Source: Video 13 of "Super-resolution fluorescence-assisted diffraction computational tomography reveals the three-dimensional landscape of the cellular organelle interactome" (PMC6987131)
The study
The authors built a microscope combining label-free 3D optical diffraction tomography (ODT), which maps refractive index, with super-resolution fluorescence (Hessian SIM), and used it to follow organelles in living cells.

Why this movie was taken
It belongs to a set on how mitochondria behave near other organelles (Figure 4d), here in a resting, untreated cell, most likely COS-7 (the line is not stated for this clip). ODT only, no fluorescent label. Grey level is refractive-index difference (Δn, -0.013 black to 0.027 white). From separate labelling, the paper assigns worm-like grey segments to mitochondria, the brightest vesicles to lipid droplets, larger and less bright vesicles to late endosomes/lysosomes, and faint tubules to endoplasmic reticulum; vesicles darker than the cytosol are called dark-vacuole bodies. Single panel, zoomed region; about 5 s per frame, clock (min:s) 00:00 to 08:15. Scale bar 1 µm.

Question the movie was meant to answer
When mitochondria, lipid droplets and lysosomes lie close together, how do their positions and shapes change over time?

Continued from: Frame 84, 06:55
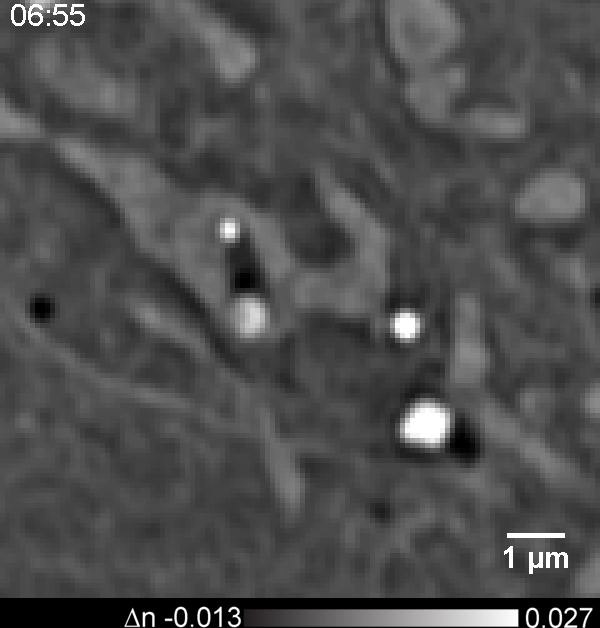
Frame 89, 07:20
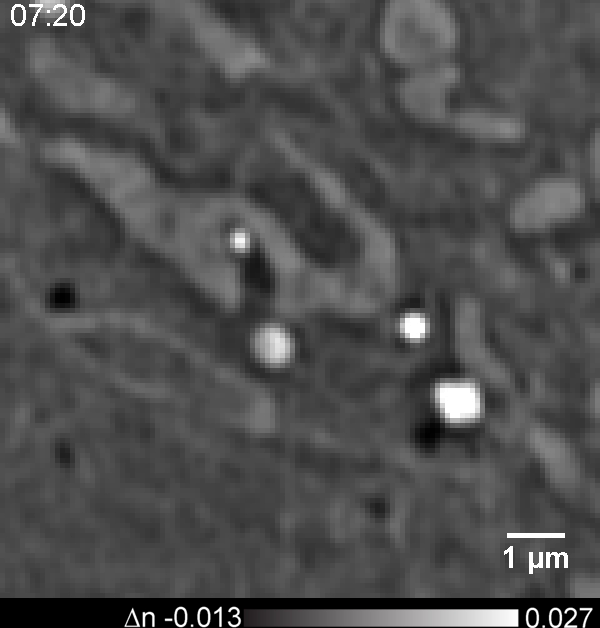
The larger lipid droplet and its dark-vacuole partner stay in contact while changing sides, which favours a flexible tether over simple pushing. The droplet barely moves until 07:05, jumps about half a micrometre by 07:10, then creeps on toward the longer mitochondrion's elbow. The dark-vacuole body rolls beneath it to the opposite side, their centres staying about 0.75 µm apart. With it out of the way, the elbow's near arm bends down in a taper toward the far segment, so the gap at 06:55 was probably displacement or tilt, not fission.

The possible lysosome leaves the mitochondrial enclosure, mostly by 07:05. The low-index region stays behind, shrinking and paling, which supports a cleft between mitochondrial arms over a towed compartment.

The hairpin's free arm steadily extends about 1 µm as it thins, probably pulled along a track. The slender tubule's tip instead retracts about 1.7 µm into a broad, blunt end, which again suits a mitochondrial tubule better than ER.

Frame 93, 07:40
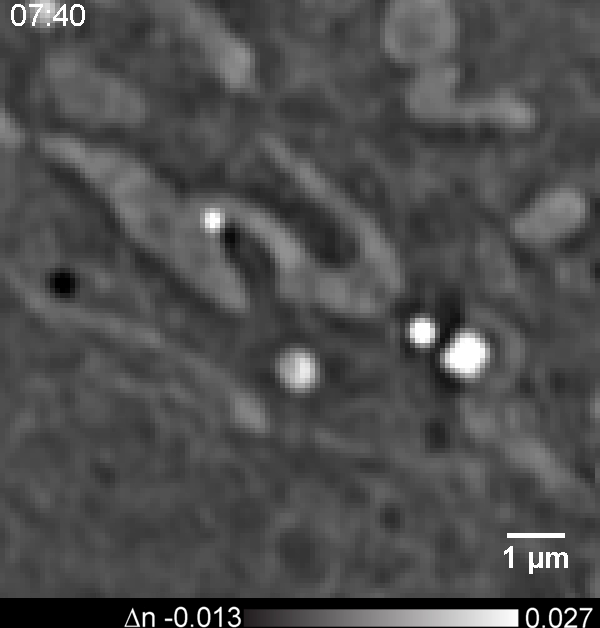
The larger lipid droplet returns to the smaller one and leaves its dark-vacuole partner behind, so the tether I favoured at 07:20 was temporary at most. It moves about 0.25 µm by 07:25 and half a micrometre more by 07:30, then stalls with the droplets' centres about 0.9 µm apart, down from 1.5. The dark-vacuole body shifts little, fades and ends 1.5 µm from the droplet. A motor probably pulled the droplet free.

The longer mitochondrion's near arm fades as the droplet arrives. By 07:40 a faint arc curves around the droplet, perhaps that arm displaced, though a diffraction ring could contribute.

In the enclosure, the small droplet hovers, then jumps about 0.6 µm by 07:40. The darkest spot goes with it while a paler gap remains, suggesting a cleft plus a small companion or the droplet's dark rim. The possible lysosome drifts 0.6 µm farther away, and the hairpin stays joined.

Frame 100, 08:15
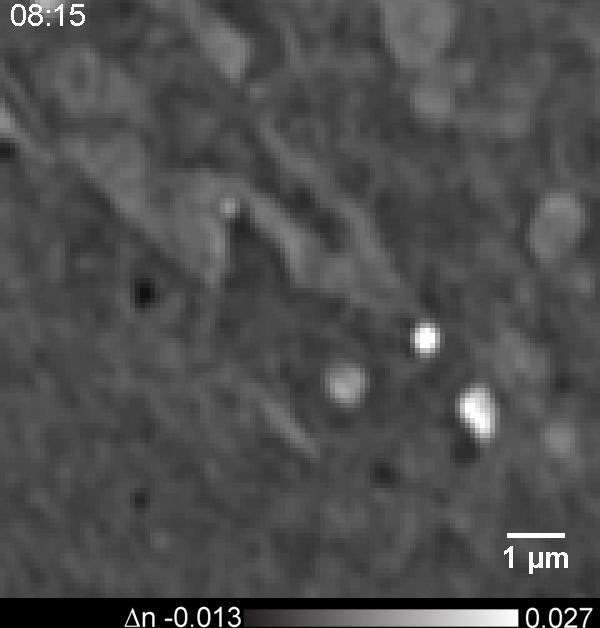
The larger lipid droplet leaves the smaller one once more, closing the movie with another brief encounter. It moves about 0.7 µm by 07:50, hardly shifts, then creeps on, while the smaller droplet hovers by the hairpin mitochondrion's bend; their centres end 1.5 µm apart. From 07:50 nearly all organelles lose refractive-index contrast together, which suggests a focus shift rather than lipid or protein loss, so the droplet's elongation and the longer mitochondrion's hazy remains cannot be read as true shape changes.

The possible lysosome jumps about 0.6 µm by 07:45, then wanders toward the droplets without touching them. A dark-vacuole body that had been still travels 1.4 µm toward the enclosing mitochondrion, mostly in two bursts separated by a pause at 08:05, fitting intermittent motor transport. The hairpin remains joined.

Over eight minutes the free-moving neighbours met and parted within seconds to under a minute, but some droplets lingered by mitochondria: the larger beside the hairpin for over two minutes, the smaller near its bend for the last two and a half, and the third by the longer mitochondrion's far end for about six. No fission or fusion was proven.

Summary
Droplets, lysosomes, dark-vacuole bodies and mitochondria in this resting cytoplasm move largely independently, but their meetings range from seconds to minutes. The lipid droplets alternate pauses with jumps of about 0.5 to 1.4 µm, probably as microtubule motors engage and release. The two main droplets start 0.8 µm apart between centres, reach about 3 µm (01:30, 02:35), dock without fusing (about 04:50 to 05:35) and end 1.5 µm apart. The larger abuts a dark-vacuole body twice, at about 05:15 to 05:50 and 06:25 to 07:20, then leaves it. A third droplet stays by the longer mitochondrion's far end for about six minutes.

The mitochondria move less but bend, stretch and retract. The hairpin mitochondrion extends a tubule over 1 µm long within seconds (03:40) and withdraws it by 03:45. Another mitochondrion's tip grows a thin strand over 2 µm long (04:10 to 04:35), which shows a gap at 04:40 and is continuous again at 05:30. The hairpin's arms look separate at 04:25 and joined at 04:50; the longer mitochondrion also shows gaps that close (02:10, 06:55). Neither fission nor fusion is proven. The possible lysosome stays within a mitochondrial enclosure until about 07:05. Contrast loss after 07:50 probably reflects focus.

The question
This movie answers it partly. Positions are clear. Droplets meet one another and dark-vacuole bodies for under a minute (00:00, 05:35, 07:20), but linger near mitochondria for longer: the larger beside the hairpin from about 02:25 to 04:45, the smaller near its bend from 05:45 to the end, and the third droplet for six minutes. The possible lysosome stays within its enclosure for seven minutes. Lingering is not binding. Reviews describe both brief and anchored droplet–mitochondrion contacts (PMC7769837), and this movie cannot tell which these are. Mitochondrial shape changes are also clear: bending, tubule extension (03:40, 04:35), narrowing and arm extension (07:20). Whether neighbours cause them is not: some coincide with a droplet's arrival, but the droplet also hides the site, and at 04:05 the link faded before it entered. Organelle identities rest on appearance, and contact, lipid transfer and fission cannot be established here.

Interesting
First, a rounded mitochondrion shifts about 1.6 µm and the hairpin's bend about 1.2 µm the same way between 02:35 and 08:15, while three other mitochondria shift only 0.2 to 0.5 µm. This suggests slow regional flow or a shared cytoskeletal network moving beneath the fast jumps, rather than stage drift. Low to moderate confidence; track inert particles and microtubules, then inhibit myosin II or depolymerise microtubules.

Second, the larger droplet and a dark-vacuole body roll around each other with centres steady near 0.7 µm in two separate meetings, the second with matched steps (05:15 to 05:50, 06:25 to 07:20). A weak, flexible tether could explain this. Low to moderate confidence, since the droplet's own dark rim blurs the distance; identify the body with endosomal and ER markers, and compare how long pairs last with chance encounters.

Third, apparent breaks repeatedly heal: the hairpin's link near the larger droplet (04:05 to 04:50) and the thin strand beside a small dark-vacuole body (04:40 to 05:30). Tilting or hiding is likeliest; rapid division and refusion is less likely. Low confidence in division; test with fast volumetric imaging, a photoactivated matrix marker and labelled Drp1.

